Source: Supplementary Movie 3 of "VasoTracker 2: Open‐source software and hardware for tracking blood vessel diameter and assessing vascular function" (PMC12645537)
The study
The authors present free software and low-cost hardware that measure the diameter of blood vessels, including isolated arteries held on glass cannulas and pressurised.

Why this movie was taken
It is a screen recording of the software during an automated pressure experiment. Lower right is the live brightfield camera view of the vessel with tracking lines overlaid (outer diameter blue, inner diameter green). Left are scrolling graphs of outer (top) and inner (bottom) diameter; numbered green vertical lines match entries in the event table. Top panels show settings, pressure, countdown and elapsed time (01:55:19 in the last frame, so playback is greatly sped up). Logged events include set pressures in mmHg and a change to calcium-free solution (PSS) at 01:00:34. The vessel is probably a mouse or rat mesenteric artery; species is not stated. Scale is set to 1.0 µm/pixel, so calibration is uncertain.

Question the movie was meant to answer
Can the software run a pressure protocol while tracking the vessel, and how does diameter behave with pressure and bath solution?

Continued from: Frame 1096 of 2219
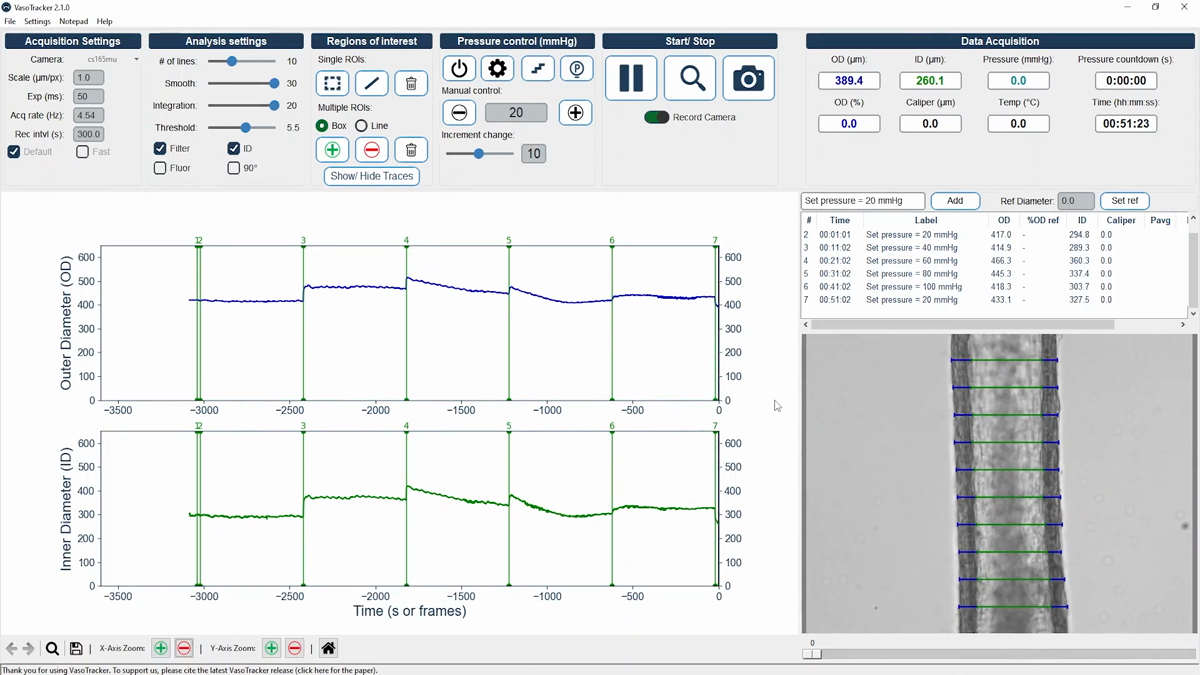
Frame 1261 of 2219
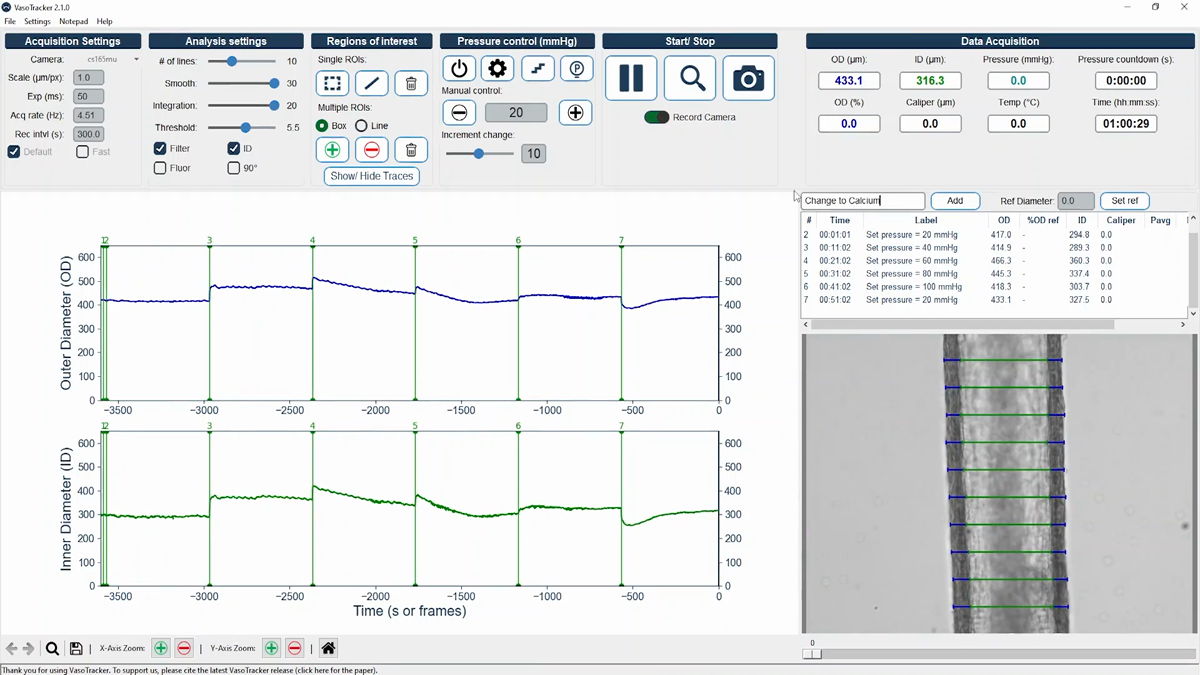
The artery relaxes at low pressure, the reopening that was missing just after the drop. At an unchanged set pressure of 20 mmHg, the lumen first keeps recoiling, from 260 to 254 µm by 52:03, then turns and widens to 291 µm by 54:29, at about 17 µm per minute at its fastest. It slows after that, reaching 316.3 µm at 1:00:29, while the wall thins from about 65 to 58 µm. Recoil should narrow the lumen, so this delayed widening supports retained tone being released. With less stretch, the smooth muscle probably repolarises, calcium entry falls and myosin activity declines, although an upward pressure drift is possible.

The lumen is now only about 3% narrower than at 100 mmHg, implying that strong active force was holding it in at the higher load. It is also about 9% wider than the 289 µm at the end of the first 20 mmHg hold, so that baseline may have carried tone, or stretching may have softened the matrix. The calcium-free change is only being typed in, so it probably did not cause dilation that began minutes earlier.

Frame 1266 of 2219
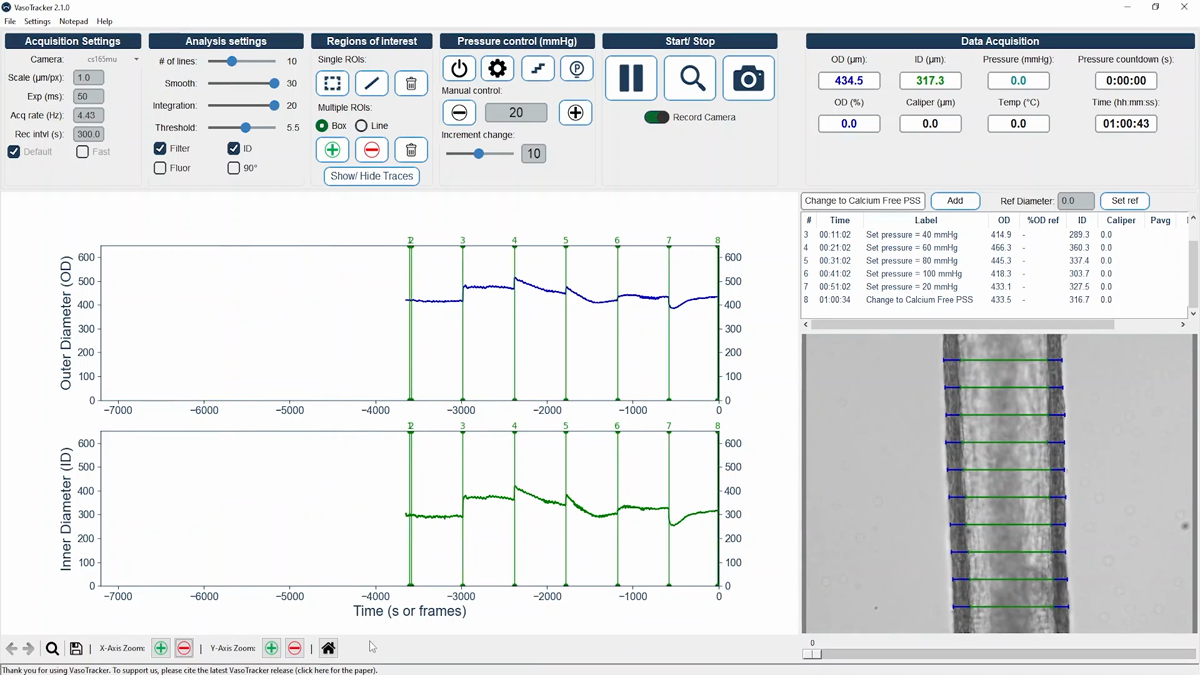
The artery shows no distinct response yet to losing external calcium, though only 9 s have passed since the change to calcium-free PSS was logged at 1:00:34. The lumen goes from 316.3 µm before the entry to 316.7 µm at it and 317.3 µm now, while the wall stays near 58 µm. That 1 µm gain is within the usual wobble and no faster than the average reopening over the previous six minutes, so it cannot be credited to the new solution.

The delay is unsurprising. Bath calcium must wash out of the chamber and wall before influx through the muscle's channels stops, and then cytosolic calcium must fall and myosin be dephosphorylated. The label also does not show when exchange began. Any tone left at 20 mmHg should appear as further widening from about 317 µm, but the reopening already under way will make that hard to separate from spontaneous relaxation.

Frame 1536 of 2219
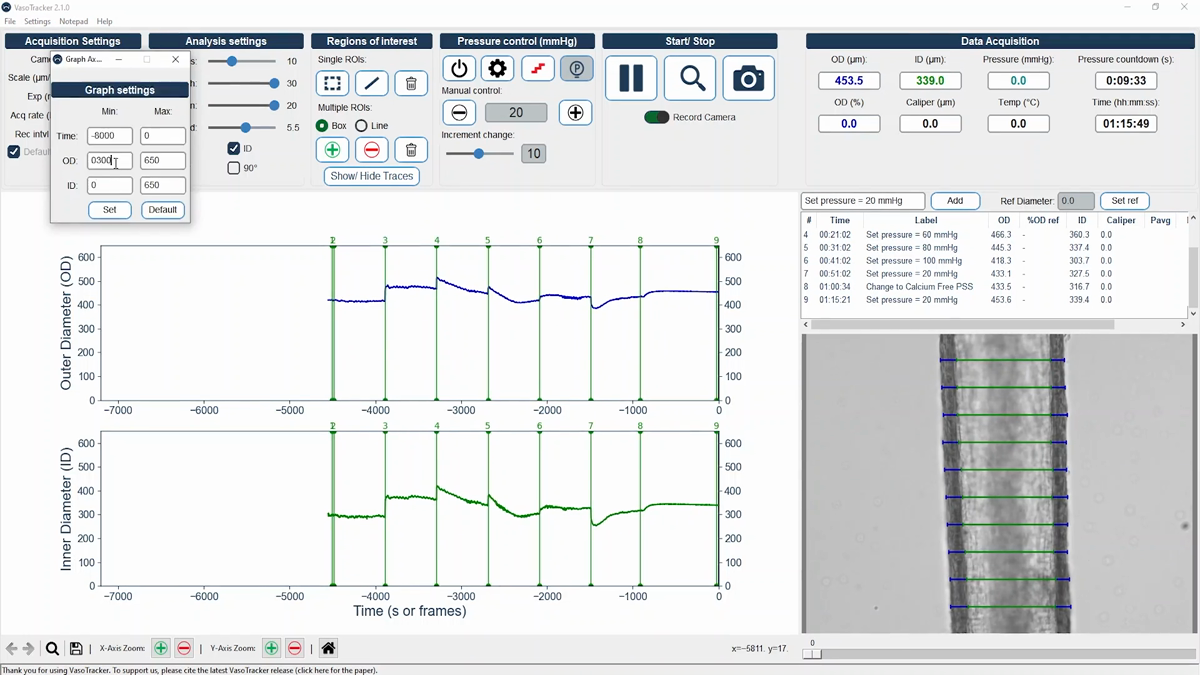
The artery dilates further after the switch to calcium-free PSS, revealing muscle tone still present at 20 mmHg. The response lags the logged change by almost a minute: the lumen reads 316 µm at 1:01:09, then widens abruptly from 318 to 332.5 µm between 1:01:23 and 1:02:03, about 20 µm per minute, and reaches 341.1 µm by 1:03:23. The earlier reopening had slowed to about 2 µm per minute, so this is a distinct event. The lag and acceleration fit calcium washing out, so that influx stops and myosin is dephosphorylated, though the solution exchange itself could have disturbed pressure.

The lumen peaks near 344 µm at about 1:05:36, then drifts slowly down to 339.0 µm by 1:15:49. A small pressure drift or slow matrix recovery is likelier than renewed tone without external calcium. The lumen is now wider than the 327.5 µm it had at 100 mmHg, strong evidence of active force there. It is also 17% wider than at the end of the first 20 mmHg hold, so that baseline probably carried tone, though matrix softening may contribute.

The new 20 mmHg entry at 1:15:21 starts a second ramp without changing the load, giving a near-passive reference.

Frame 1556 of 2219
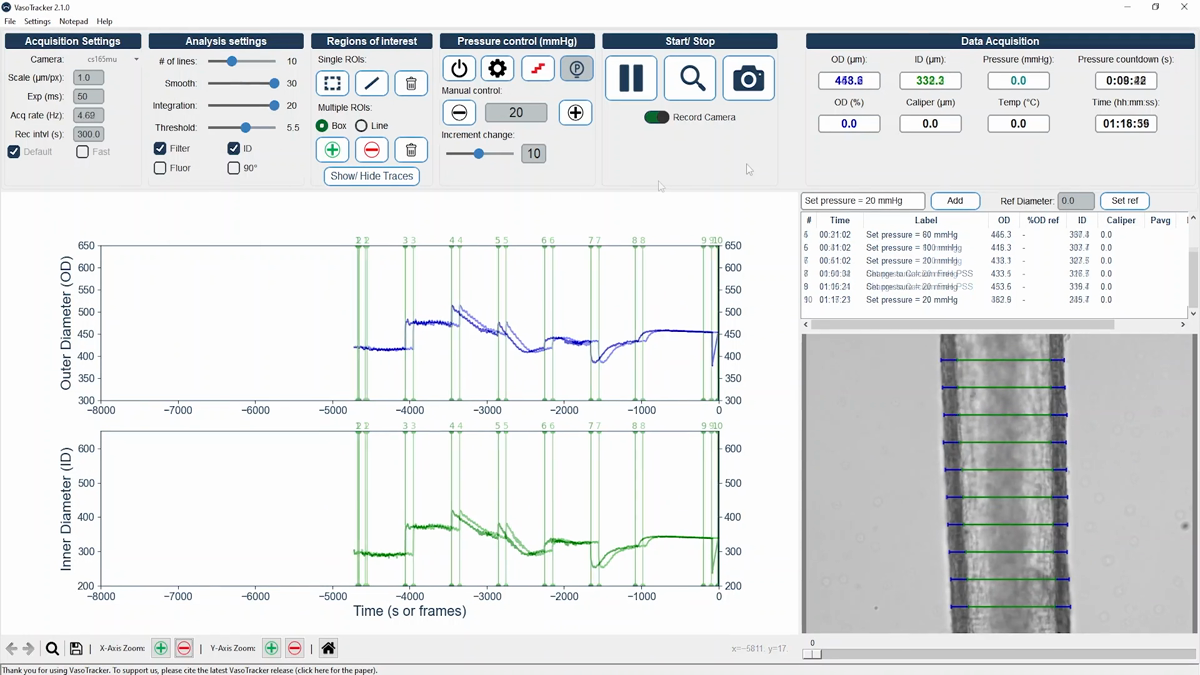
The artery collapses toward a much smaller diameter and is later found re-expanded, probably by passive recoil as distending pressure is lost and restored. Its lumen holds near 339 µm until at least 1:16:29; the trace then plunges within about 20 s, and the last value logged before a gap, at 1:17:23, is 245.7 µm inside and 382.9 µm outside. By about 1:18:39 they are back near 332 and 449 µm, approximate because two screen images overlap here. How fast the artery refilled is unknown, because the straight climb in the trace bridges about a minute without data.

Renewed smooth muscle contraction is unlikely without external calcium and should not reverse this completely. A stop-protocol prompt appears and the operator stops and restarts the camera, so pressure handling is the likelier cause, though the 0.0 readout cannot confirm it. The paired diameters conserve wall area to within about 5%, favouring real recoil over lost tracking. The remaining 2% lumen deficit could reflect viscoelastic recovery or incomplete repressurisation.

The second ramp has been abandoned and restarted from about 1:18:22, so this later hold becomes the near-passive reference.

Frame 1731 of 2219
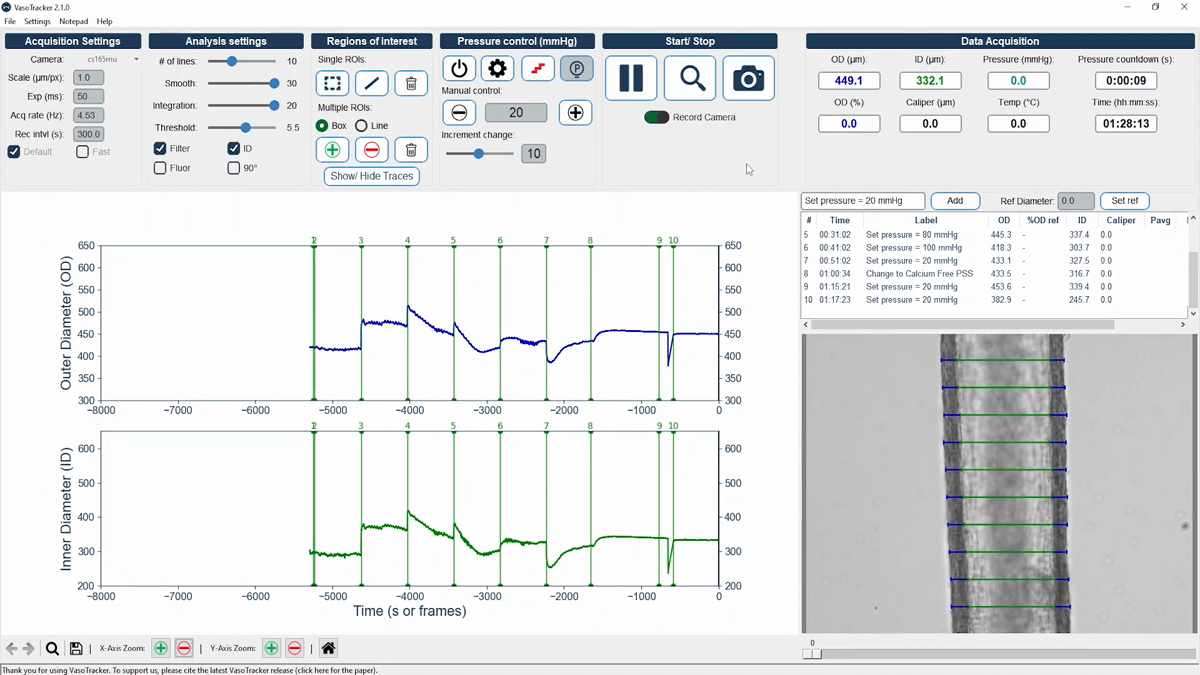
The artery now behaves as a quiet, nearly passive tube, with its matrix balancing a steady load at a set 20 mmHg. From 1:20:13 to 1:28:13 the lumen goes only from 334.7 to 332.1 µm and the outer diameter stays between 449 and 450 µm. During the first 20 mmHg hold, by contrast, both wandered by several micrometres. The calm fits smooth muscle left without calcium to drive fluctuating force, although the wobble had already shrunk to less than half during the late reopening at 20 mmHg, before calcium was removed, so loss of tone may matter as much as the solution itself.

The absence of recovery toward 339 µm makes slow creep after incomplete repressurisation less likely. The artery may have reset slightly through matrix recoil, or the load may be a little lower. It is still about 15% wider than in the first hold. With 9 s left, this is the reference for the next step.

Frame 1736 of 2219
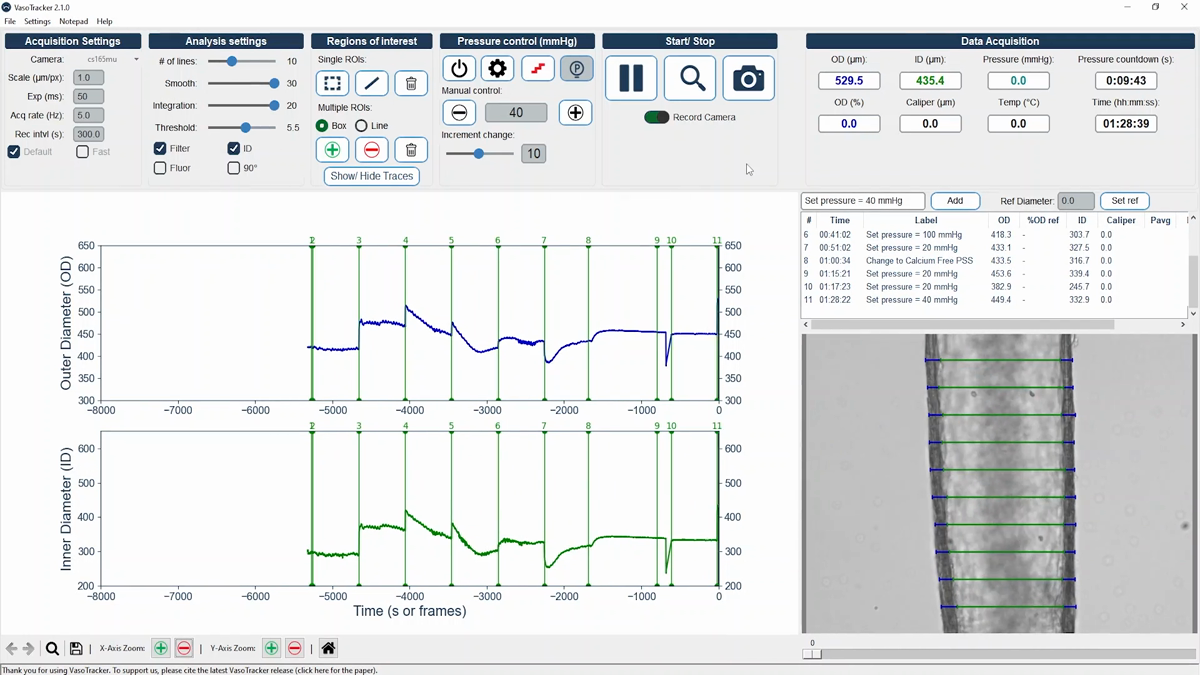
The calcium-depleted artery distends almost as a passive tube when 40 mmHg is commanded at 1:28:22. Its lumen grows from 332.9 to 423.4 µm within about 4 s, then more slowly to 435.4 µm by 1:28:39, consistent with prompt stretching of elastin followed by viscoelastic creep. The wall thins from about 58 to 47 µm with its cross-sectional area nearly unchanged, and if the pressures are true, mean stress roughly triples to 25 kPa.

At a similar time after the first 40 mmHg step, the lumen was only 373 µm, and with calcium it peaked at just 419 µm at 60 mmHg. Smooth muscle tone therefore probably limited those earlier distensions, though matrix softening from repeated loading may contribute. The proportional gain is similar, 31% now against 29% then, so this step alone does not show greater distensibility. One end widens more than the other, by about 20% against 14%, perhaps revealing natural taper or uneven wall compliance. It is too early to confirm that the later myogenic narrowing is abolished.

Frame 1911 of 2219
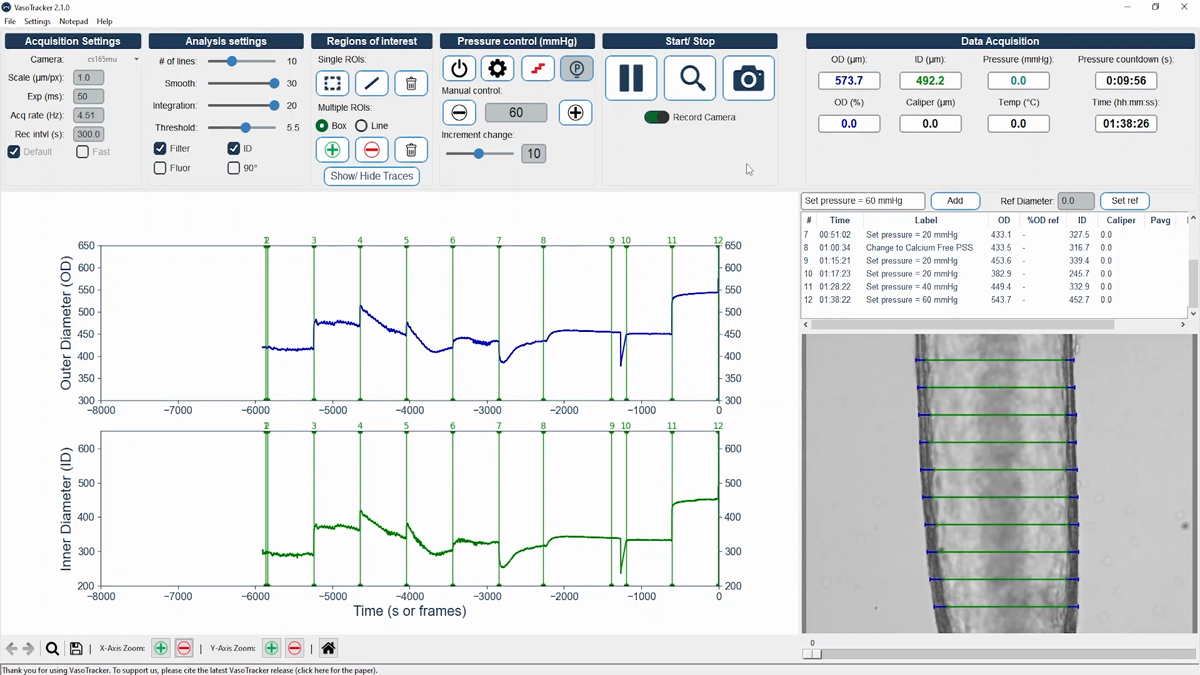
With calcium removed, the artery creeps outward under load where it previously held or narrowed, so myogenic opposition is absent at a set 40 mmHg. The lumen widens from 435.4 to 444.4 µm in the first 94 s, then slows and reaches 452.7 µm by 1:38:22. Wall area is nearly conserved, as expected of viscoelastic creep in elastin and collagen.

In the first 40 mmHg hold, the lumen instead fell from 373 to 360 µm. It now ends 26% wider than then, against 15% wider at 20 mmHg. Over the whole hold it gained 36% rather than 24%, so the similar early gains I noted understated the role of tone, though matrix softening may contribute.

The 60 mmHg step then distends the lumen to 492.2 µm within 4 s, only 9% against 27% for the last step at that time. Collagen is probably taking up load and stiffening the wall, but creep has barely begun. Calculated wall area drops about 4%, perhaps from tracking lag or lengthening.

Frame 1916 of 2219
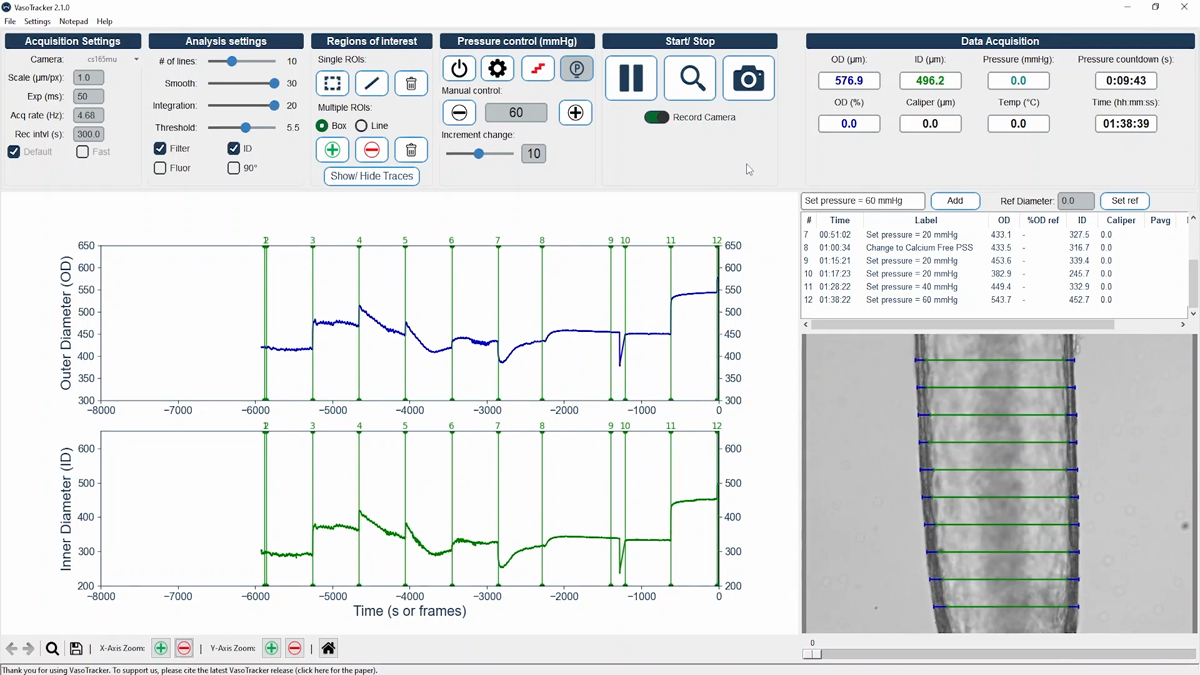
The calcium-depleted artery is still creeping outward at a set 60 mmHg, but its wall is yielding much less than at the previous step. In 13 s the lumen widens from 492.2 to 496.2 µm and the outer diameter from 573.7 to 576.9 µm, about a third of the creep over the matching interval at 40 mmHg. The total lumen gain is just under 10%, against 31% then, as expected if collagen fibres are straightening and taking over load from elastin. If the pressures are true, mean wall stress is now about 49 kPa, up from roughly 27 kPa.

The lumen is about 19% wider than at a similar time after the calcium-containing 60 mmHg step, but that earlier constriction took minutes, so its absence here is not yet tested. Calculated wall area remains about 4% below its pre-step value, which makes the brief tracking lag I suggested less likely; slight lengthening or edge-detection bias in the thinner wall, now about 40 µm, could explain it.

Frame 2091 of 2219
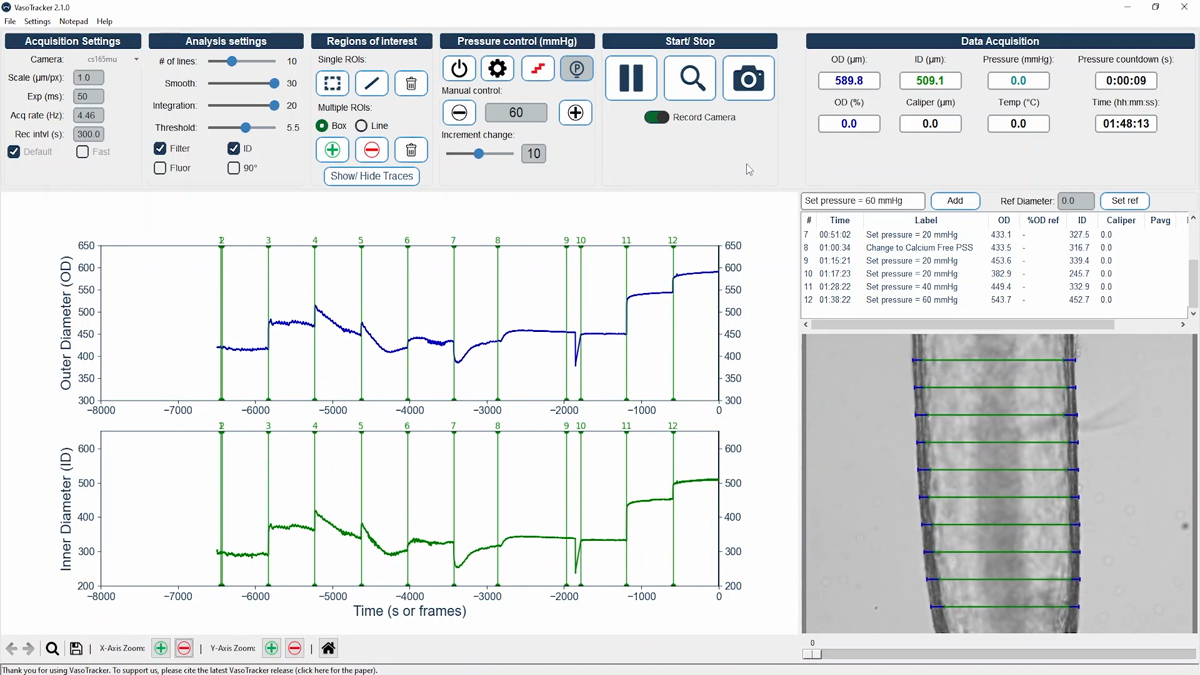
The calcium-depleted artery completes the 60 mmHg hold without any myogenic constriction, the test my last note left open. Its lumen creeps from 496.2 to 501.1 µm in 94 s, then ever more slowly to 509.1 µm by 1:48:13. With calcium, the same set pressure saw it narrow from about 419 to 337 µm. It is now about 51% wider than at that endpoint, against 26% at 40 mmHg and 15% at 20 mmHg. This growing gap suggests that active smooth muscle force increased with pressure, though matrix softening and the unverified load may contribute.

The decelerating, unreversed widening fits viscoelastic creep in the matrix. Over this interval the lumen gains 2.6%, compared with 4.0% over the matching part of the 40 mmHg hold, as expected if collagen is bearing more load. If the pressure is real, mean wall stress is about 50 kPa.

Calculated wall area stays roughly 2 to 4% below its pre-step value through most of the hold, which points to a persistent edge-detection bias or slight lengthening rather than a passing tracking lag. With 9 s left, this is the near-passive 60 mmHg reference.

